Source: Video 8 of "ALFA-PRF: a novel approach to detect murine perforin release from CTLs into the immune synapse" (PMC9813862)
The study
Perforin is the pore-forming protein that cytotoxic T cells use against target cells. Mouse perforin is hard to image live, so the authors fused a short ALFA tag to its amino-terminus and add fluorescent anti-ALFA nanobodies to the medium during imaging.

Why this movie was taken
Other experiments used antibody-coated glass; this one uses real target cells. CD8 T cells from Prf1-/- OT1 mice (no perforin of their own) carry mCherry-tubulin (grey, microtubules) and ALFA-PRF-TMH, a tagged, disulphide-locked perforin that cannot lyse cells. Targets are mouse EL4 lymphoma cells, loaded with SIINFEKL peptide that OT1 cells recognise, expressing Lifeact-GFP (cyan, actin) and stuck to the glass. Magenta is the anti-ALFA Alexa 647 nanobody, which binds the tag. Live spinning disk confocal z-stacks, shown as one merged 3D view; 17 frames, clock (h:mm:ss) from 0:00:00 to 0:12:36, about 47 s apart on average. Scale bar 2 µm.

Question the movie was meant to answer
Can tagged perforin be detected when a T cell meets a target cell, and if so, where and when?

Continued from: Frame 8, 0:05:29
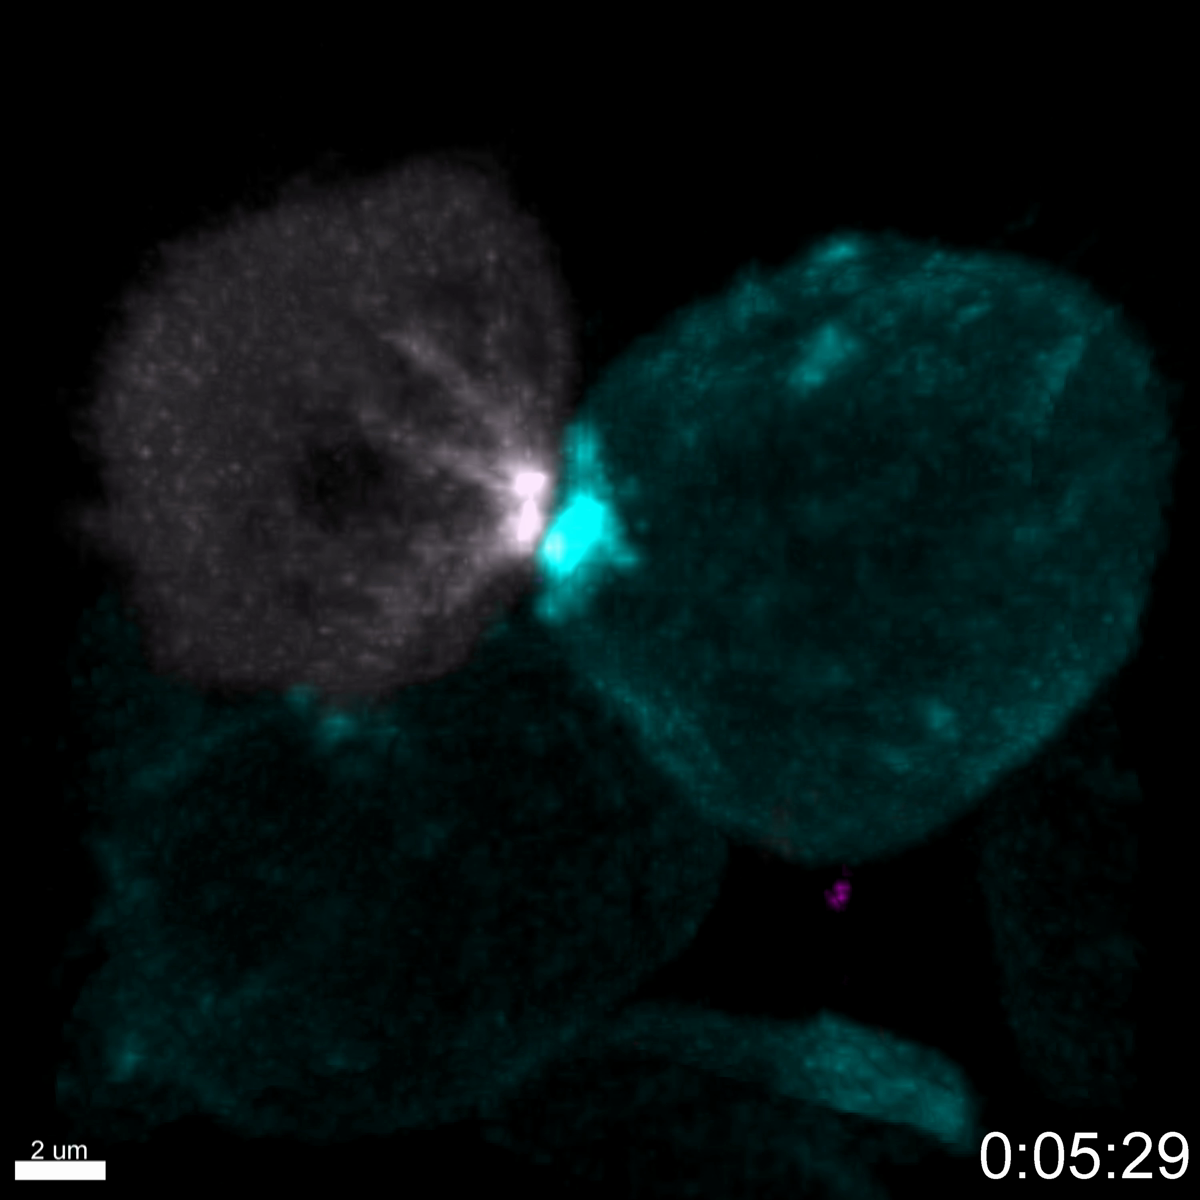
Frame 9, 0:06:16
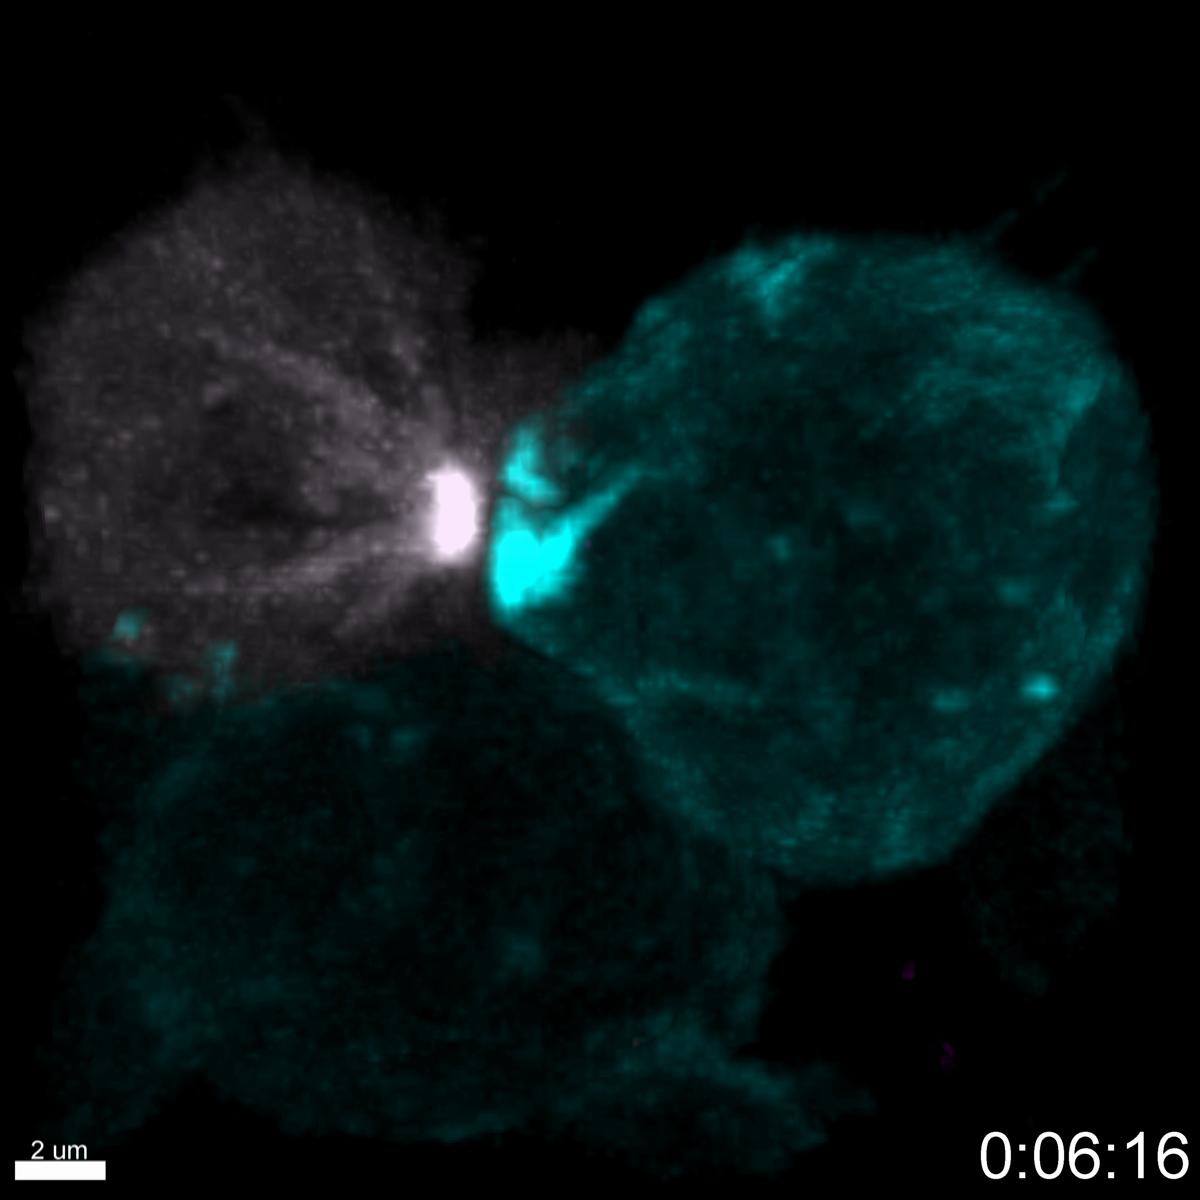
The T cell and EL4 cell stay mechanically coupled. The T cell's body and centrosome shift back by about 1.6 µm, and the target's contacted face follows by about 1 µm while its far side moves much less, so the target is being drawn out toward the T cell. This supports pulling through adhesion and actomyosin. A thin, tubulin-poor lobe now reaches along the target's upper shoulder, so the T cell is spreading again rather than only compacting.

The target's cortical Lifeact patch enlarges and sends a roughly 3 µm strand inward, perhaps an actin cable or membrane fold aligned by tension. The docked tubulin focus is now one bright bar, which weakens the two-centriole reading, and microtubules still fan from it around the probable nucleus.

The pale spot at the patch has gone and no clear nanobody signal replaces it. If it was perforin, that first exposure was small and brief: the protein has dispersed, moved or been taken up within 47 s. Sustained exposure is still not seen nearly four minutes after docking was first seen. The faint specks between the targets are far from the synapse.

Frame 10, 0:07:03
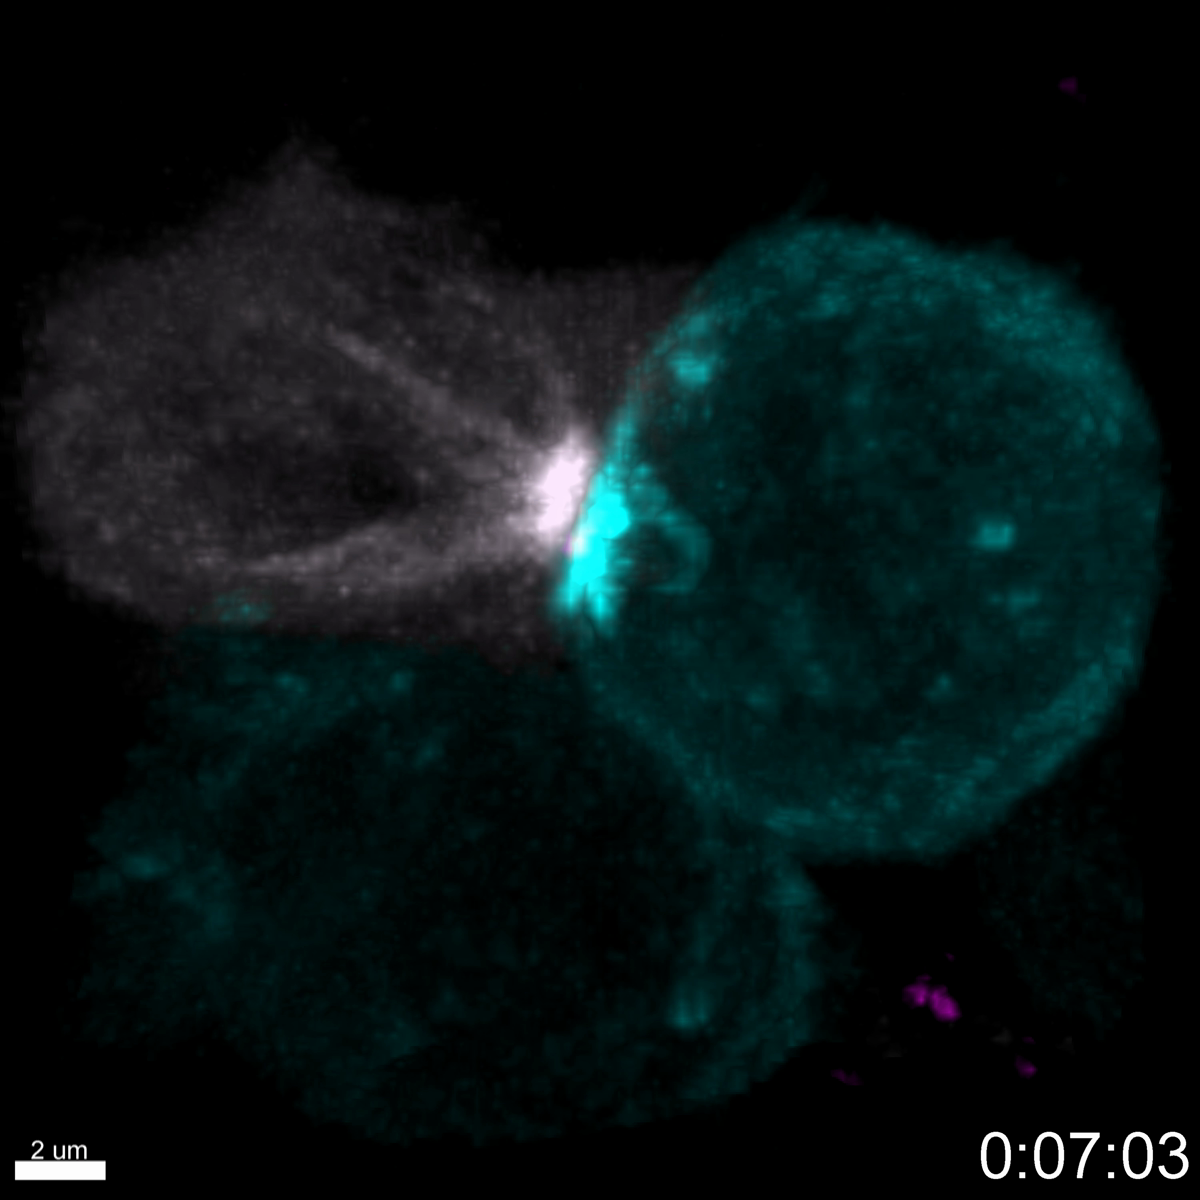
The pull on the EL4 cell relaxes and the T cell follows the target's face as it springs back. The centrosome advances about 2.3 µm while the T cell's rear barely moves, so the T cell lengthens. The target's contacted face retreats 1.5–2 µm and loses its taper while its far side stays put, and the T cell's tubulin-poor front widens the contact to about 9 µm. Elastic recoil of the target could explain this alone, with actin-driven protrusion of the T cell perhaps adding a push; the face becomes rounder but is not visibly dented.

The tubulin focus now almost abuts the target, still gathering microtubule bundles from both sides of the probable nucleus. Opposite it, the target's Lifeact patch flattens into a band along the interface. The inward strand is replaced by a loop about 1.3 µm across, perhaps actin around a membrane infolding.

About 1 µm from the centre of the tubulin focus, a pale spot with a nanobody fringe appears at the cleft. It is brighter than the spot at 0:05:29, and its fringe has the nanobody's own hue, which tubulin overlap would not give. Perforin is therefore probably exposed here, about 4.7 minutes after docking was first seen, after none was visible 47 s earlier. The stronger nanobody clumps between targets remain far from the synapse.

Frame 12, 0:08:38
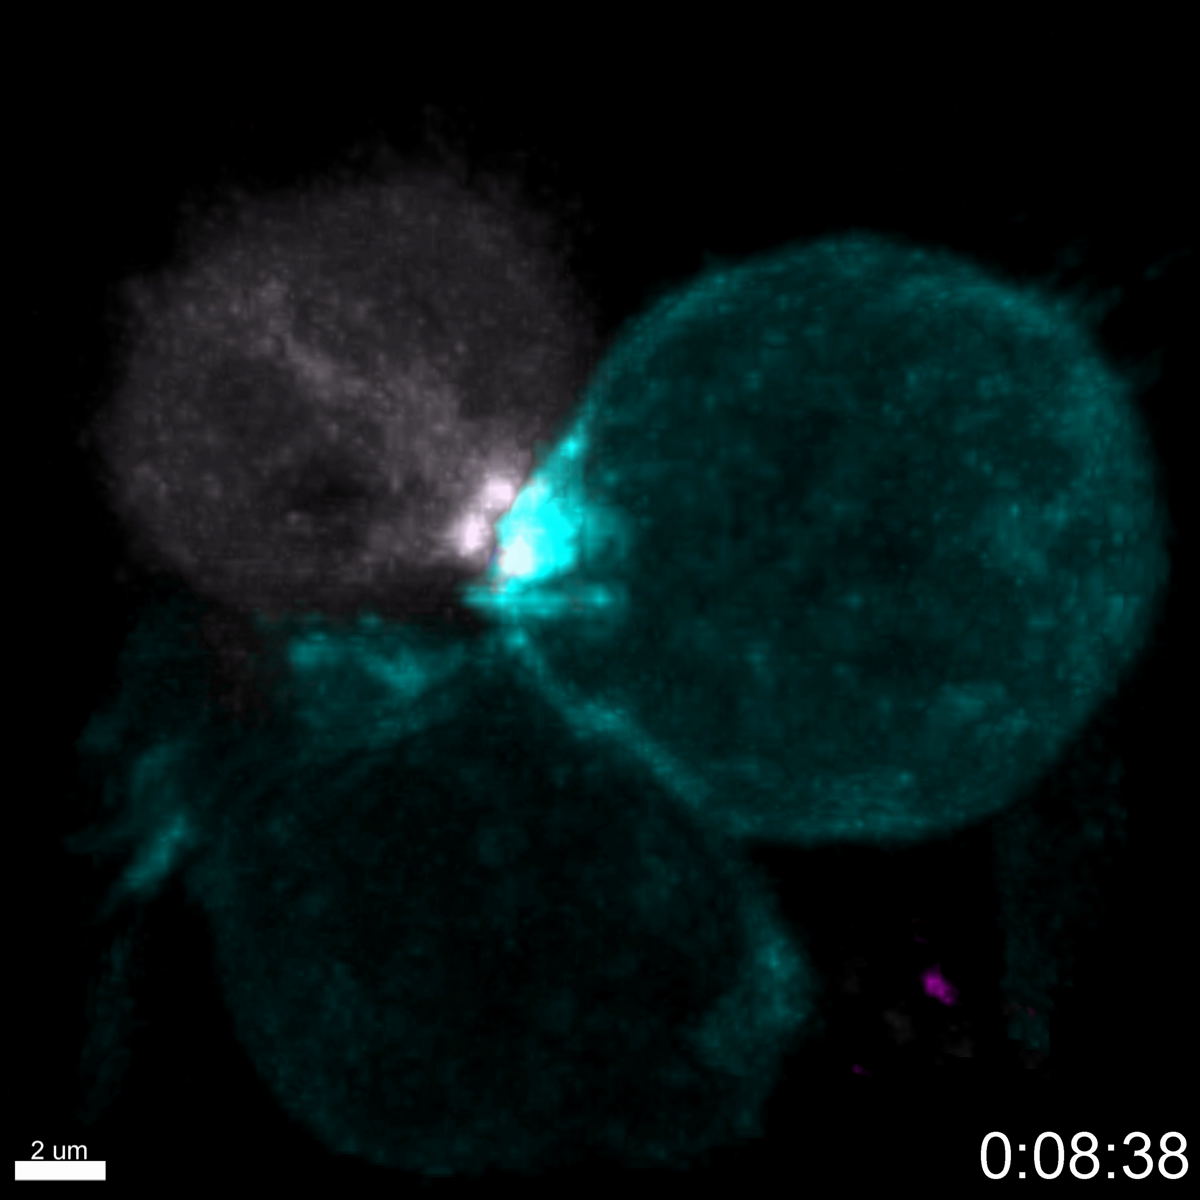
The T cell now shows convincing perforin exposure at the synapse. At 0:07:50, about 5.5 minutes after docking was first seen, a compact nanobody spot about 0.5 µm wide sits in the cleft, less than 2 µm from the centrosome and against the target's Lifeact patch. This fits local exocytosis of one or a few granules and confirms the fringe seen at 0:07:03 as its probable start. By 0:08:38 the deposit has grown: a pale spot about 1 µm wide, as bright as the nanobody gets anywhere in this movie and clearly separate from the tubulin focus, lies within the Lifeact patch, with a thin nanobody fringe on its T cell side. This is nanobody overlapping the target's actin rather than tubulin. The perforin may have attached to the target or been carried by its membrane, but this merged view cannot show whether it entered.

Meanwhile the T cell rounds up, withdraws its upper front and narrows the contact to about 5 µm. The target's face tapers roughly 1.5 µm toward it while its far side stays put, so pulling has resumed alongside exposure. In other T cell synapses, granules also fuse where the integrin LFA-1 is under pulling force (PMC9184626). The tubulin focus splits in two again, reviving the two-centriole possibility. The target keeps its round shape and Lifeact signal, as expected for lysis-dead perforin.

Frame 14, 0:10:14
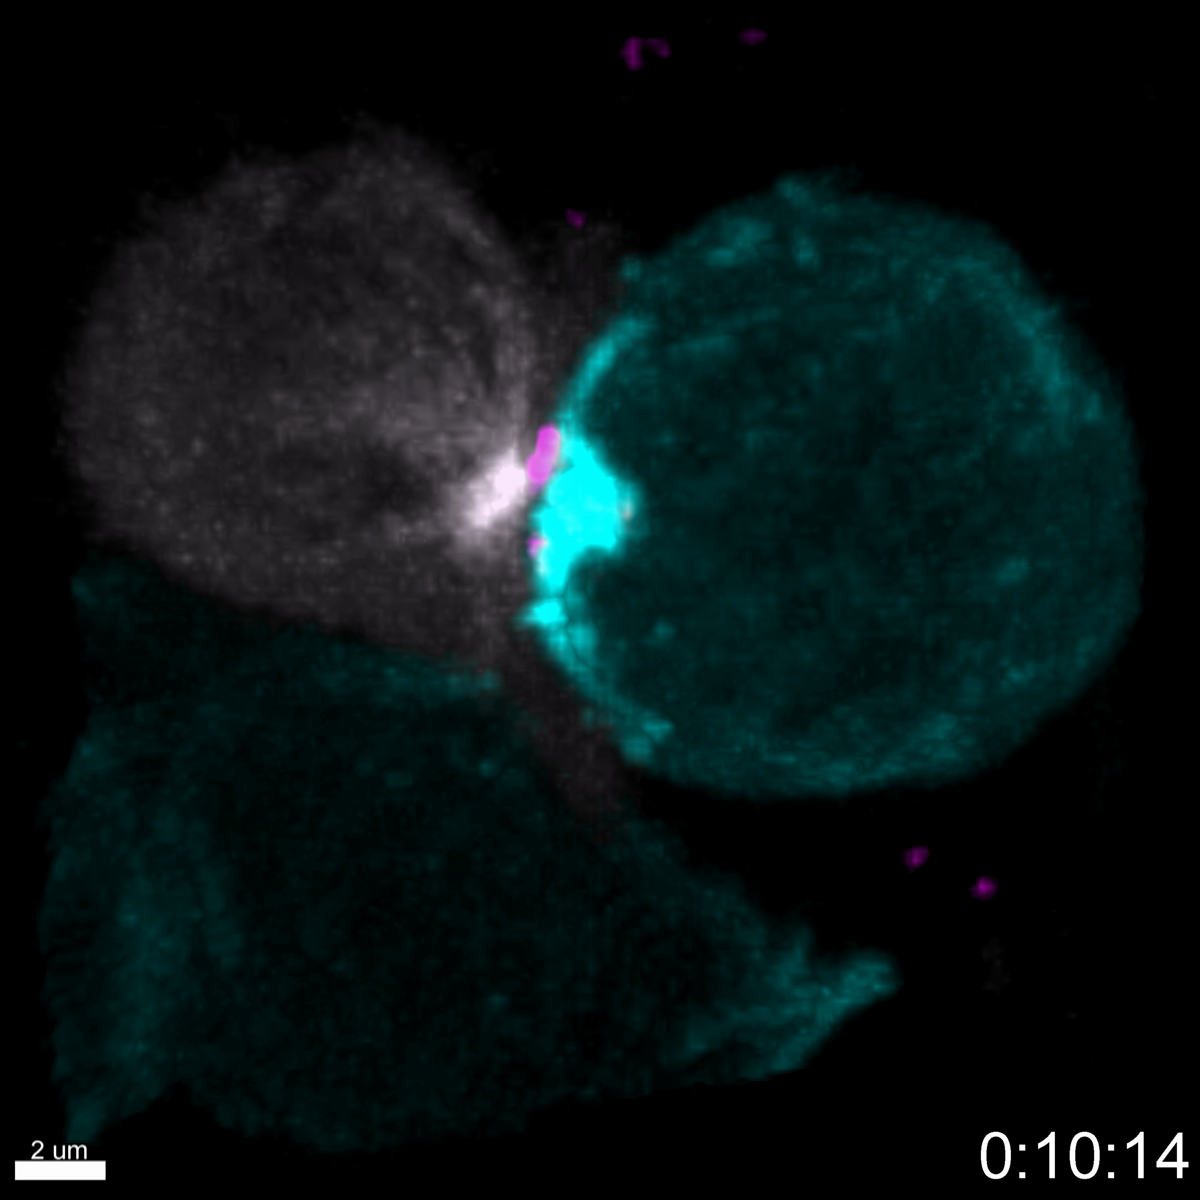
The T cell now keeps adding perforin to the cleft. At 0:09:26, a new nanobody spot about 0.5 µm wide appears directly in front of the docked centrosome, separate from the earlier pale spot, which persists lower in the Lifeact patch. By 0:10:14 the new deposit has lengthened to roughly 1.3 µm along the interface, and a smaller spot lies about 2 µm away, near where the earlier one was. Persistence and growth at this site argue for repeated granule fusion, although spreading of one deposit could contribute. Perforin also stays confined to the cleft, as a tight synapse should ensure. A tiny pale spot at the patch's inner edge might be perforin taken up by the target, but overlap in depth is possible.

The T cell meanwhile re-spreads tubulin-poor lobes along both flanks, one between the two targets, widening contact to about 11 µm. The target's taper flattens and its Lifeact patch thickens to about 2 µm, perhaps as a response to force or membrane disturbance. It remains rounded and Lifeact-positive, with no visible lysis.

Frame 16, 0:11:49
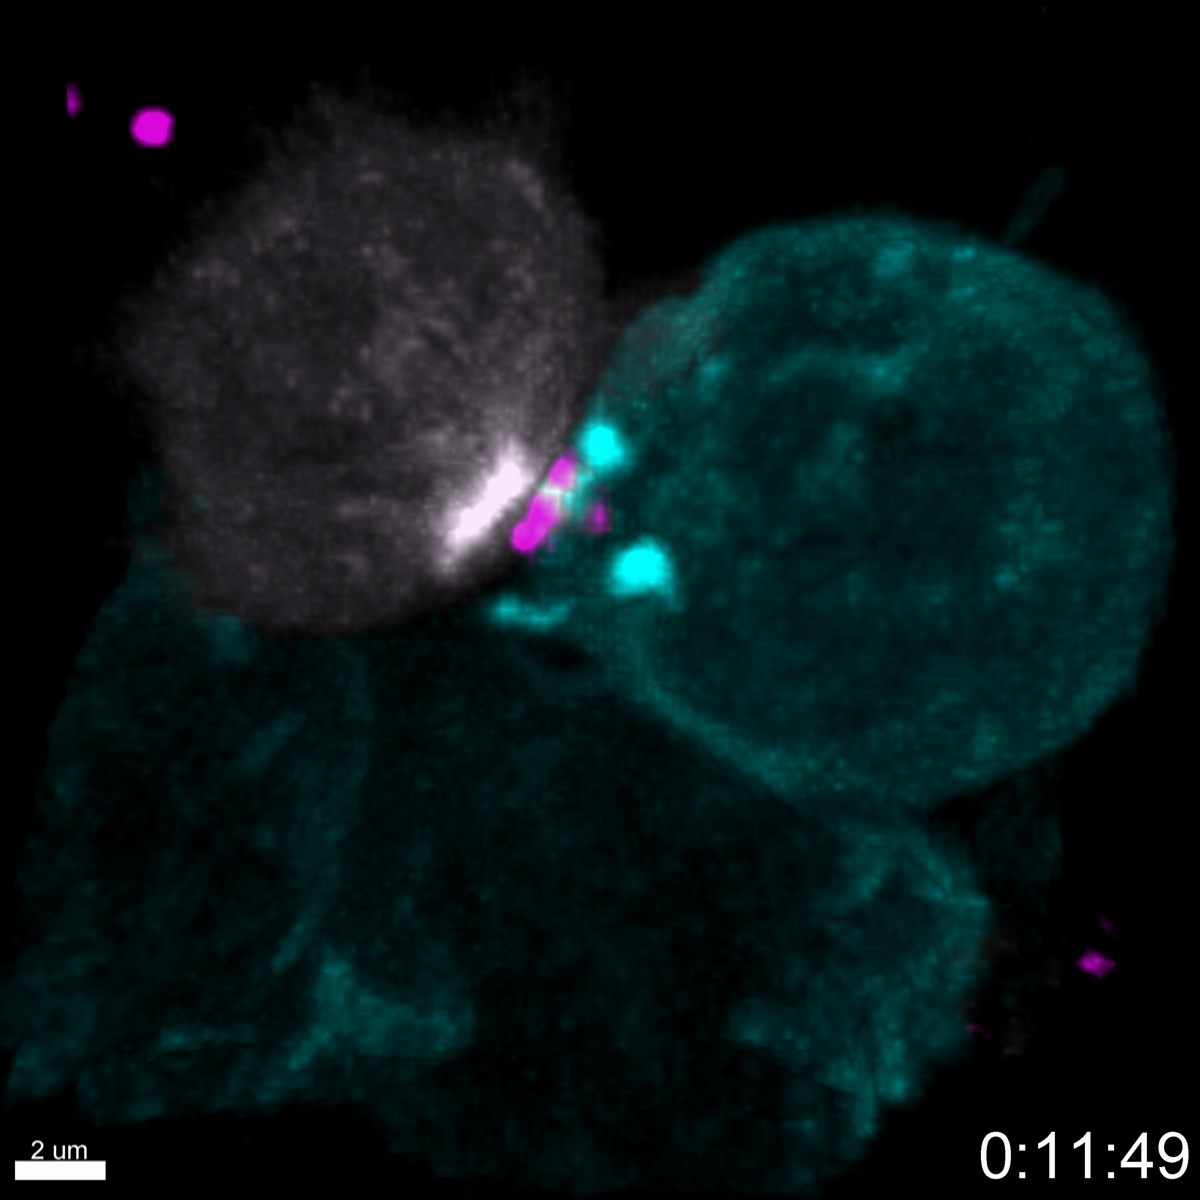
The T cell keeps building up perforin at one site, and some may now sit on the target side of the cleft. The two separate deposits have become an almost continuous nanobody band, about 1.8 µm long at 0:11:01 and 2.4 µm at 0:11:49, fitting further granule fusion or merging of earlier deposits. The docked tubulin focus, briefly split, is now a bar parallel to this band and under 1 µm away.

A second nanobody spot lies 1–1.5 µm into the target at both times, near the tiny pale spot seen earlier. This strengthens the case for perforin carried in on a membrane fold or taken up, though overlap in depth remains possible.

The target's Lifeact patch shrinks to a wedge, then resolves into two roughly 1 µm clumps, leaving little actin behind most of the deposit. The contacted face tapers again as the T cell's lower lobe withdraws, so renewed pulling may be breaking up the cortex. The target stays rounded, with no visible lysis. The large nanobody ball beyond the T cell is away from the synapse, probably a drifting aggregate.

